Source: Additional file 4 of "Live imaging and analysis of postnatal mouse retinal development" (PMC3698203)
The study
The authors set up a CO2-independent chamber to keep pieces of newborn mouse retina alive under the microscope. They film fluorescently labelled cells, track their nuclei and sort the tracks by statistical clustering.

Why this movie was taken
It is one of the long recordings of control retina. Retinas from newborn (P0) mice were electroporated with H2B-GFP, a histone fusion that labels the nuclei of transfected cells only, cultured for 20 h, embedded in agarose and filmed by 2-photon microscopy. Stacks were taken every 30 min, for 24 h according to the caption. GFP is shown in grey; a few nuclei are pseudo-coloured (blue, green, red) so they can be followed, and these colours are not separate markers. The paper says filming is done at the folded edge of the explant, which gives a side view across the retina with the apical-basal axis in the image plane. The frames do not label which side is apical. Single panel; no clock or scale bar is visible in the first and last frames.

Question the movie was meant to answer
How do individual nuclei in the living retina behave over about a day, in position, shape and number?

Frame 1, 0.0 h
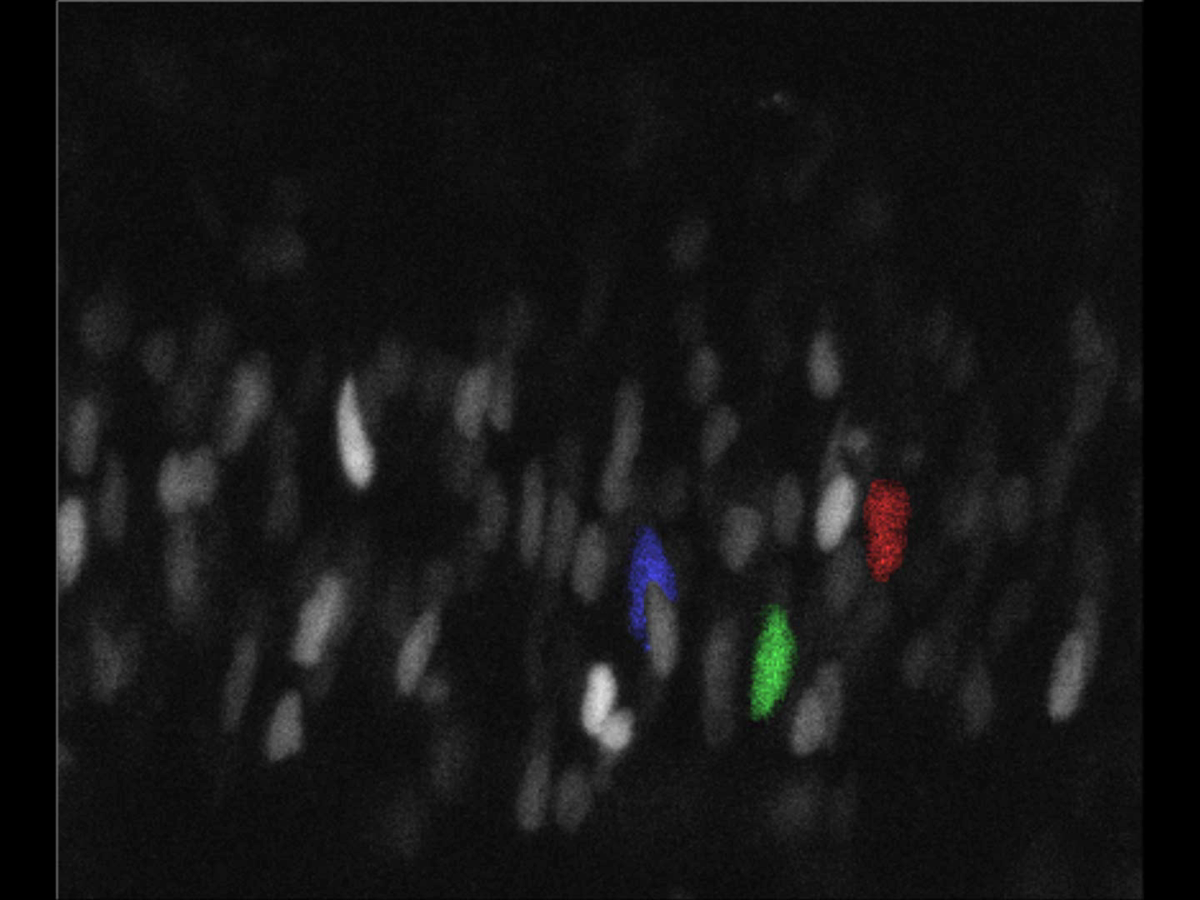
The newborn mouse retina is still a neuroepithelium under construction, and the H2B-GFP nuclei here belong to a scattered, electroporated subset of it; unlabelled cells must fill much of the dark space between them. In other work, P0 progenitors span the tissue as thin bipolar cells. Their nuclei move basally around S phase, return to the apical surface and divide there (interkinetic nuclear migration), yielding more progenitors or postmitotic cells, mostly rods at this age, with bipolar and Müller cells following. Because H2B stays on chromatin, the recording can follow nuclear position, shape and division, though not cell identity.

At the start, most labelled nuclei occupy a broad band at staggered depths, as expected of a pseudostratified tissue whose cells are out of step. Many are slender and share nearly the same long axis, probably squeezed by packed neighbours within narrow radial processes. The three nuclei chosen for tracking lie within this band, all elongated and apparently in interphase. I see no clear metaphase plate. Two bright nuclei touching each other could be recent sisters or simply neighbours. Brightness varies widely, probably reflecting plasmid dose, dilution by division and focal depth. Direction of movement and which side is apical cannot yet be read.

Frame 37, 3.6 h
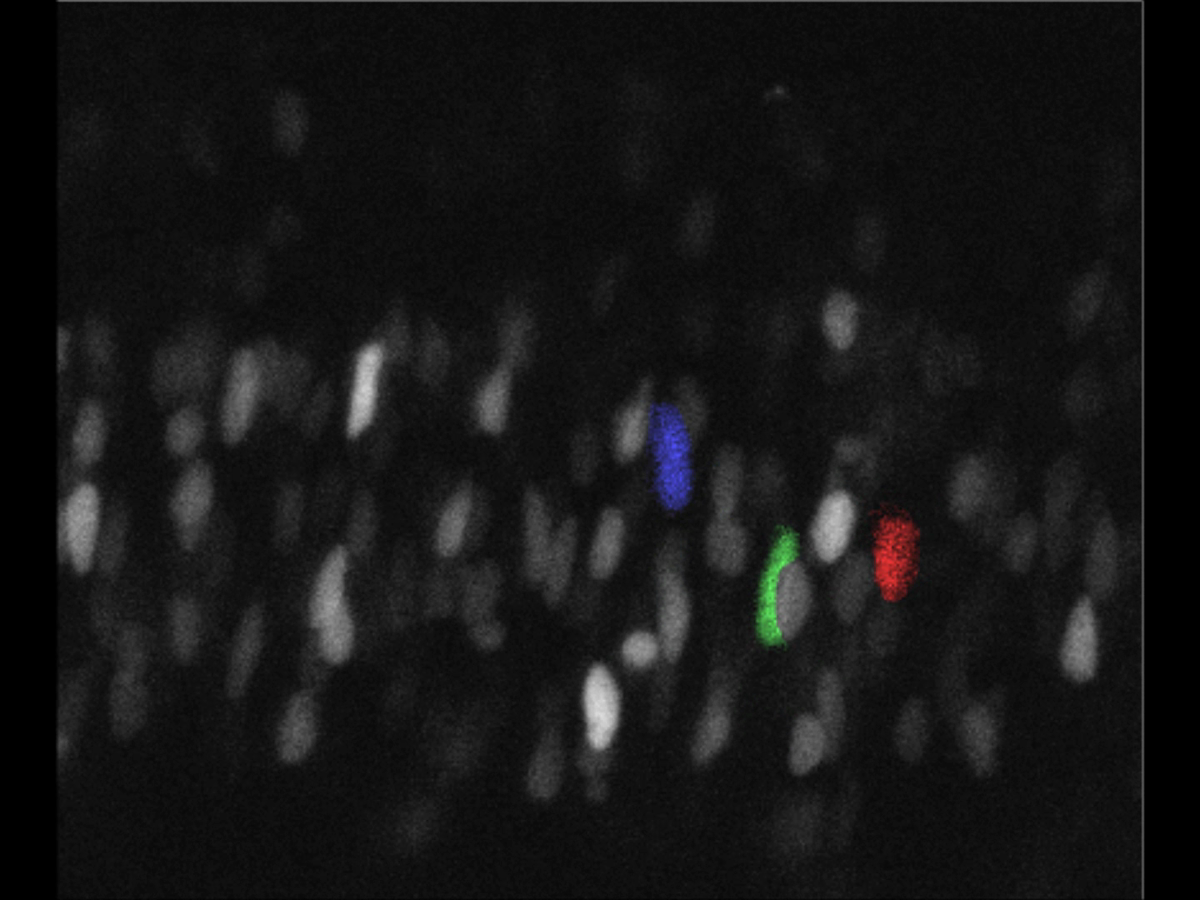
Individual nuclei are moving along the tissue's radial axis independently of one another, as expected if each cell repositions its own nucleus. The blue-tracked nucleus travels about its own length in one direction, leaving behind a neighbour that had overlapped it and barely moved, so tissue drift cannot explain the shift. The green-tracked nucleus follows the same direction later and over a shorter distance, while the red one slips back by only about a quarter of its length. The green nucleus's crescent outline is probably overlap with another nucleus, not deformation.

In zebrafish retina, actomyosin powers most such movements and microtubule motors play a minor part (PMC2791877); displaced neighbours can also be pushed passively. Without a division or an apical landmark, I cannot tell whether these nuclei are heading toward mitosis or away from it.

Of the two bright touching nuclei, the smaller passes its partner and becomes compact and round. It could be approaching mitosis, condensing in death, or lying end-on. Their separation does not settle whether they are sisters.

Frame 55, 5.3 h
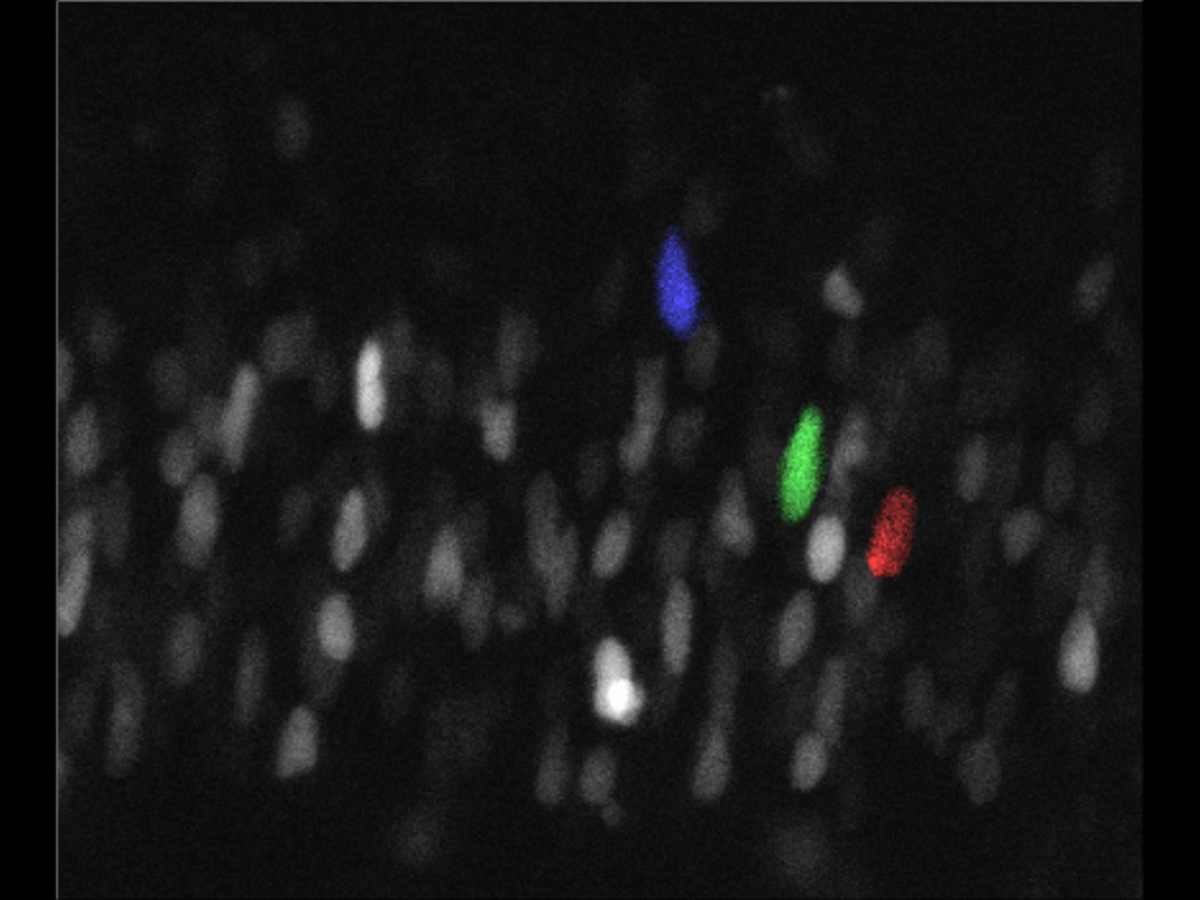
The blue-tracked nucleus now makes a fast, directed run along its radial axis. It first advances slowly beside a neighbour, then covers more than its own length in under an hour and leaves the dense nuclear band. The burst suggests active force more than random jostling. In other neuroepithelia, rapid smooth runs typify apical migration in G2, but only a division would confirm that here. The nucleus stays slender, so it is not visibly in mitosis.

The green nucleus travels the same way more steadily, passing a bright neighbour that shifts slightly backward. Its full oval outline supports the earlier overlap explanation. The red nucleus advances little.

The compact round nucleus has reversed and now overlaps its bright partner. It has stayed rounded without dividing, which weakens imminent mitosis; its greater brightness could mean condensation or overlapping signal. Elsewhere, one long bright profile resolves into two nuclei, probably overlapping cells separating, since no mitotic figure is seen.

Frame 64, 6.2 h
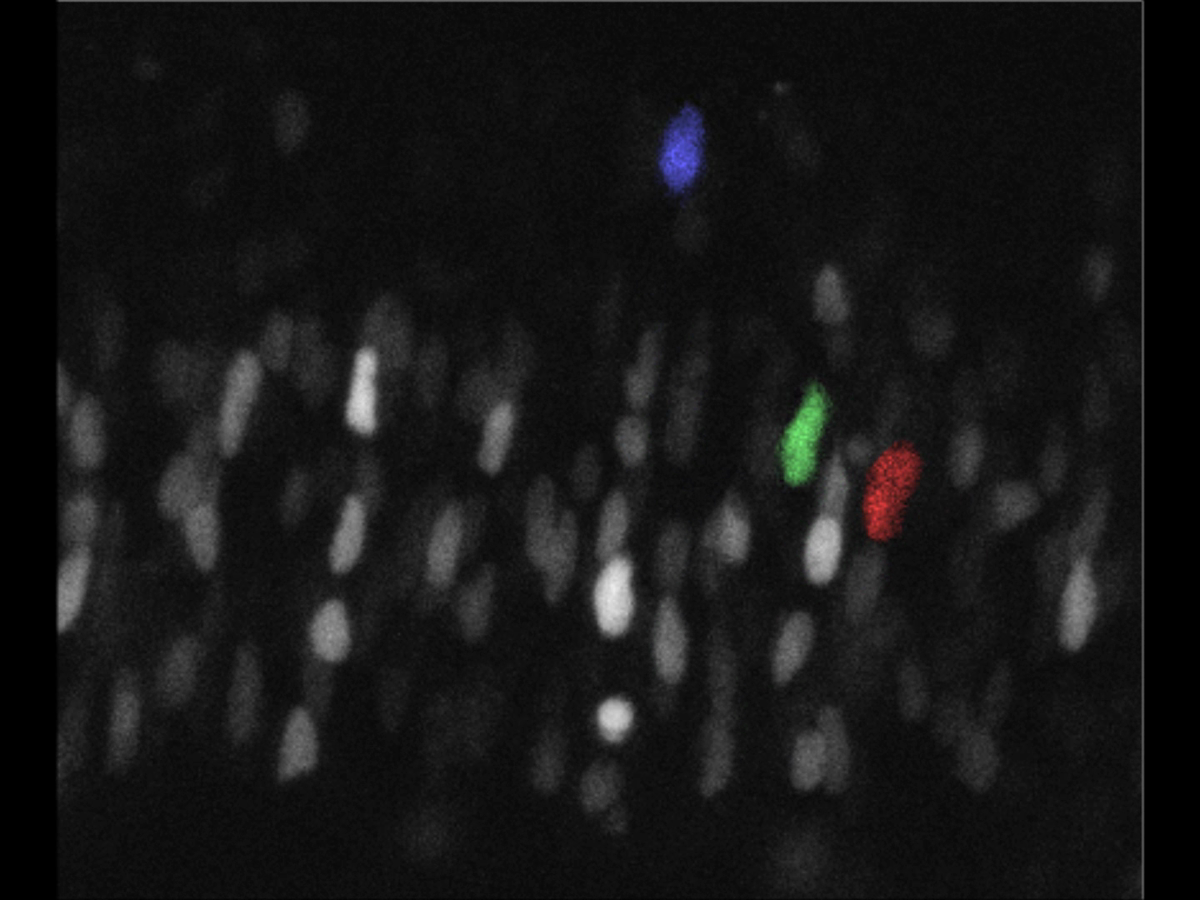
The blue-tracked nucleus continues its fast run in the same radial direction, again covering more than its own length in under an hour, so force is probably still being applied to it after it leaves the crowded band. It is now shorter and slightly plumper. This could reflect looser packing or early rounding before division, but it is still oval, with no mitotic figure.

The green nucleus advances only a fraction of its length. The red one, until now nearly stationary, moves a comparable distance and broadens, through deformation or a change in focal plane. The bright neighbour beside them stays put, so this is not drift.

The bright pair separates mostly because the larger, oval nucleus moves about its own length the same way as blue, while the round one shifts slightly back. Apart, the round nucleus loses its extra glare, so much of that was summed overlap. It remains small, smooth and undivided, making mitosis still less likely; pyknosis or a compact interphase nucleus both fit.

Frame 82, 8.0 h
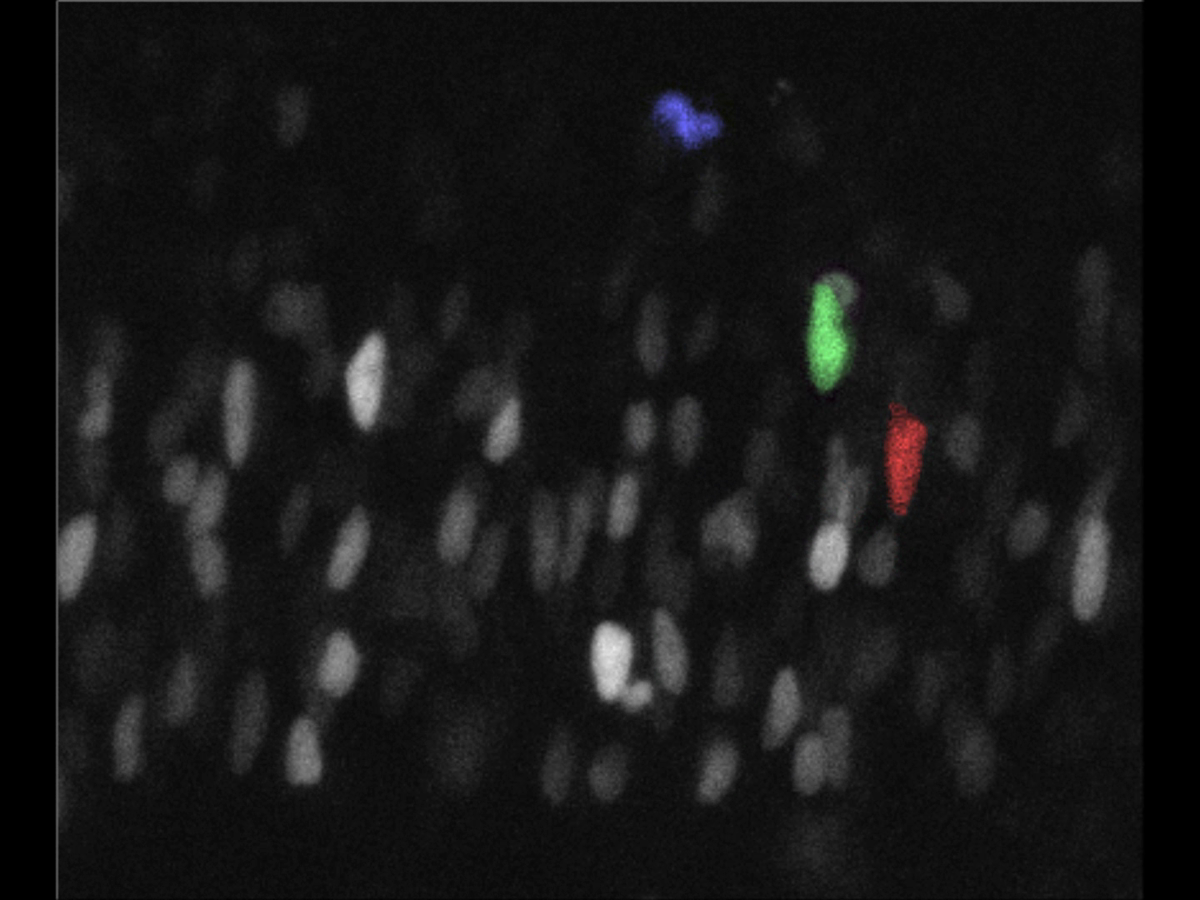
The blue-tracked progenitor is now probably entering mitosis. After its run ends, its nucleus turns from oval to round with mottled H2B signal, then collapses into a compact, lobed clump lying roughly across the radial axis. That sequence fits chromosome condensation followed by prometaphase or an imperfectly aligned metaphase plate. Apoptotic fragmentation is less likely after such a run, but two daughters are needed to exclude it. Its fast migration now reads as a G2 nucleus returning to the apical surface, so the sparsely labelled side is probably apical.

The green nucleus, after advancing little, jumps nearly its own length the same way between two successive images, about 0.9 h apart, staying elongated, and may be following the same G2 programme. The red nucleus slips back, then advances, more like local jostling.

The bright oval nucleus reverses basally, so its earlier move was no committed run. Its round companion shrinks, dims and becomes bilobed, which favours pyknosis, though partial overlap or departure from focus could contribute.

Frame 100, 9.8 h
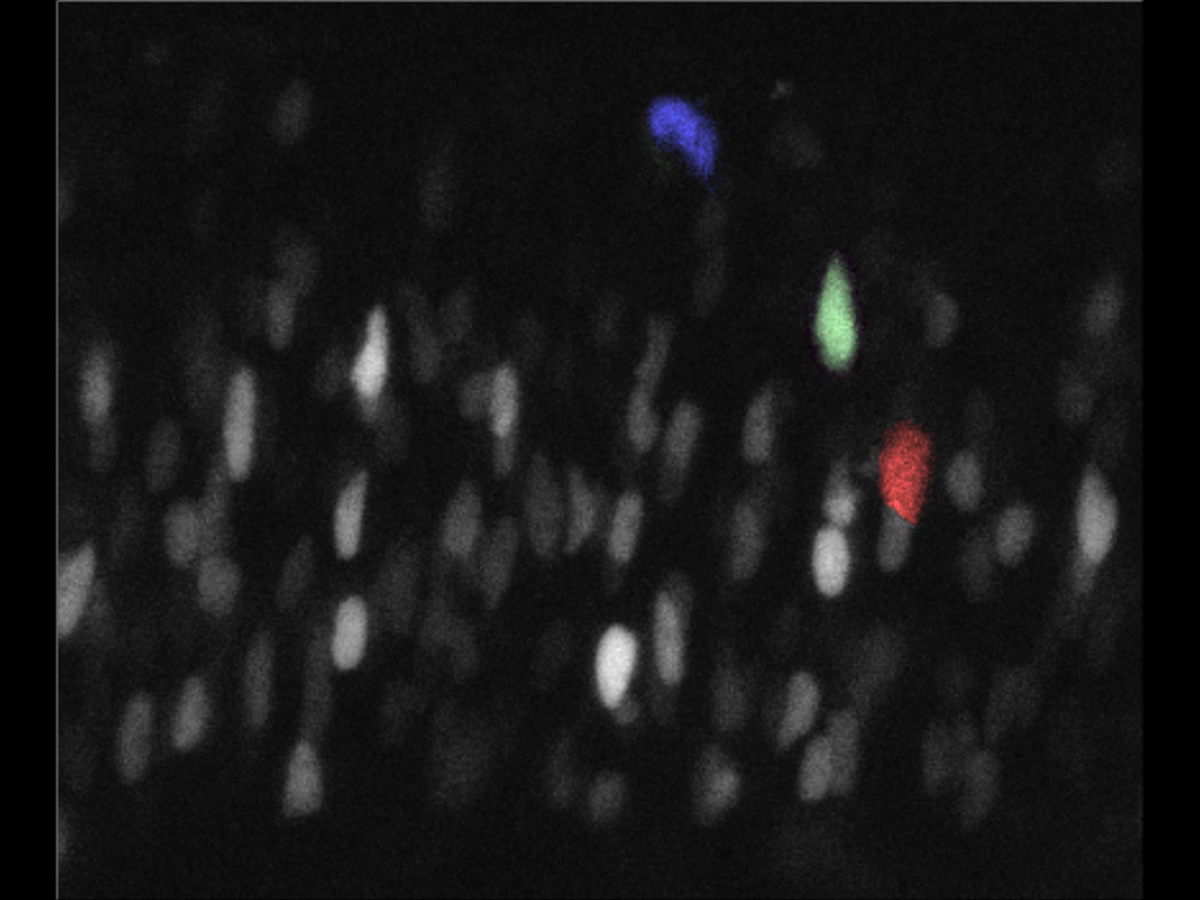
The blue-tracked cell probably passes through or leaves mitosis at the apical side, but a division is still unproven. By 8.9 h its condensed clump has become a larger mass with a small, faint piece beside it. By 9.8 h that piece is gone, leaving one smoother, curved body with a basal taper. Two daughters still close together, or one lost from the focal plane, would fit, and the smoothing suggests chromatin decondensing. The detached piece could instead be a fragment of a dying nucleus, so apoptosis remains possible.

The green nucleus advances only a fraction of its length and then stalls, tapering apically but not rounding. If it is in G2, its migration is intermittent. The red nucleus drifts slightly basally and broadens without net progress, supporting jostling by neighbours.

The bright oval nucleus holds its depth while its small companion dims to a faint remnant against it. That fits a pyknotic nucleus breaking down or being cleared, although overlap or loss of focus could also hide it.

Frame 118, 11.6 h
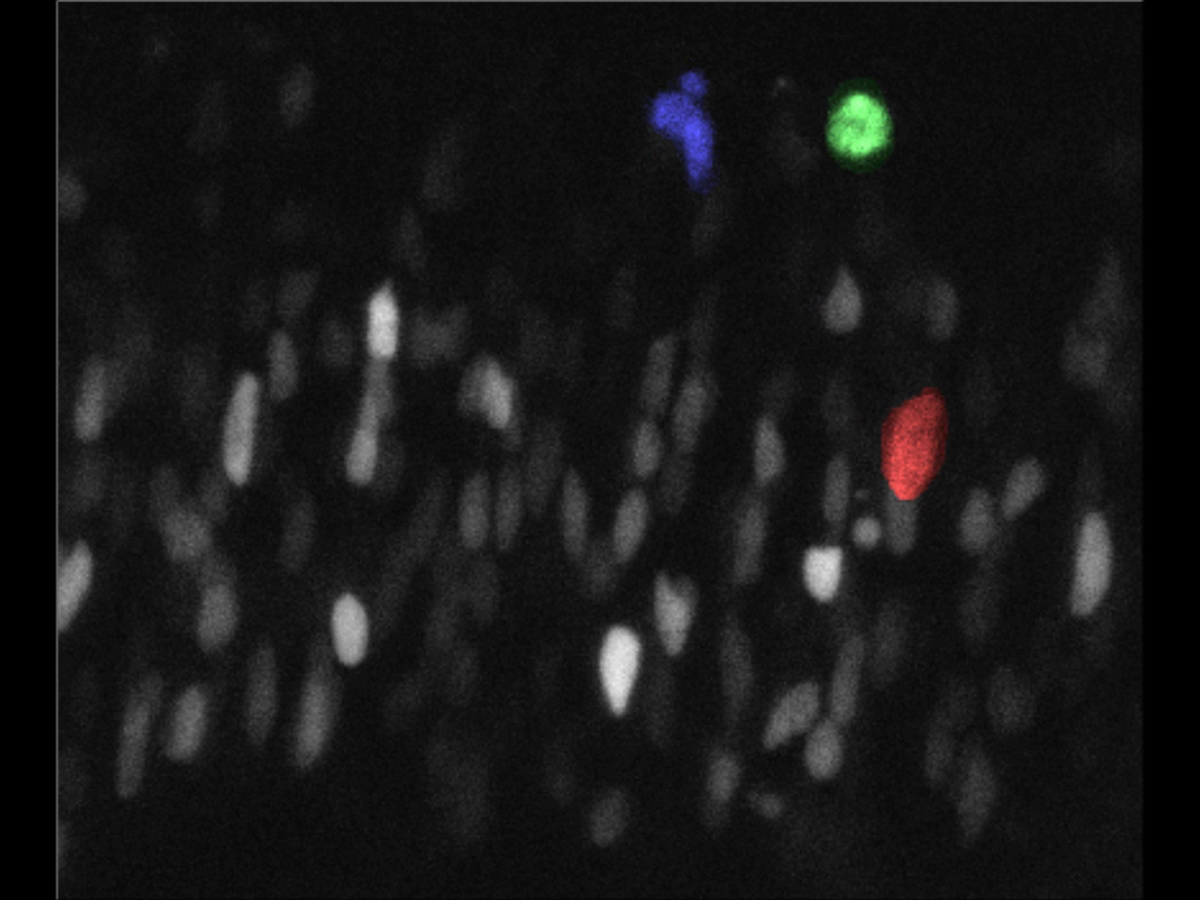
The green-tracked progenitor has now resumed its apical migration and is probably entering mitosis. Its nucleus, stalled at 9.8 h, moves about its own length apically and loses its taper by 10.7 h. It then runs further to the depth where the blue cell condensed, ending round with coarse, patchy H2B signal. That fits prophase or early prometaphase, with condensed chromosomes not yet on a plate. Two nuclei rounding at the same depth strengthens the case that this is the apical side, and makes the green nucleus's earlier intermittent travel more convincing as G2 migration.

The blue-tracked chromatin arches by 10.7 h, then shows a rounded lobe, a radially elongated lobe and a small apical piece. Touching daughters, one stretching basally, could explain the lobes, but the extra piece keeps fragmentation or faulty segregation possible.

The red nucleus ends as a large oval slightly more apical, still without a committed run. Beside it, a small, smooth, round body, present since about 8.9 h, stands clear of other nuclei by 11.6 h; it looks pyknotic. The bright oval nucleus's faint companion is no longer visible, consistent with clearance or focus loss.

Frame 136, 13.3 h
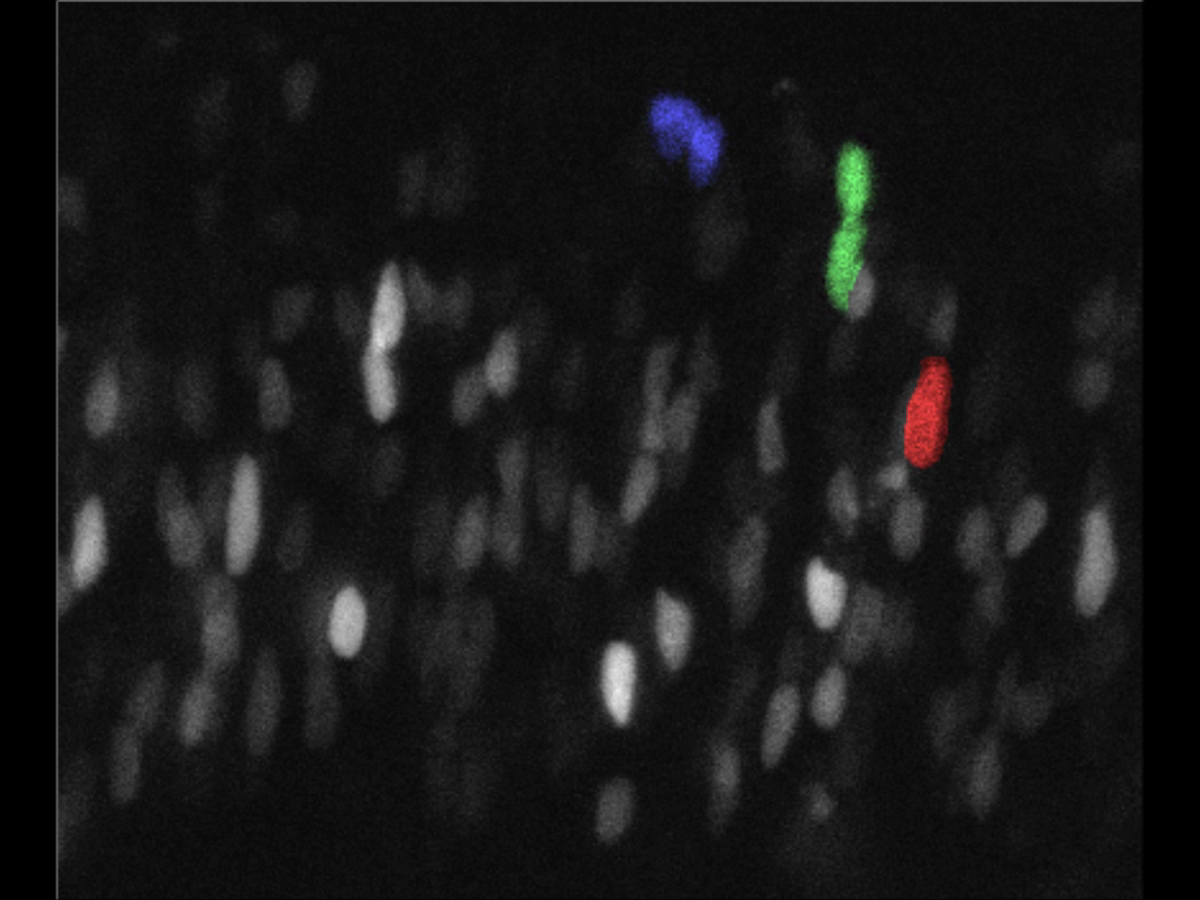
The green-tracked progenitor has most likely divided at the apical side, completing the sequence its G2 migration suggested. At 12.4 h its H2B signal is still one coarse mass with a basal taper. By 13.3 h two slim nuclei of similar size lie end to end along the radial axis. No plate or anaphase was caught, so the cleavage plane is unknown; end-to-end daughters need not mean a horizontal cut. Both nuclei already lie more basally, the lower overlapping a neighbour that has hardly moved, so the daughters probably elongate and re-enter the radial processes quickly.

The blue-tracked chromatin loses its small apical piece, hooks, then forms two touching lobes. This favours paired daughters lingering apically, though abnormal mitosis remains possible.

The red nucleus moves slightly apically and slims, exposing a dim profile beside it; its earlier breadth was probably partly overlap. The small round body just basal to it becomes irregular at 12.4 h and is a cluster of spots by 13.3 h, as expected if a dying nucleus is breaking up, though shifting overlap could contribute.

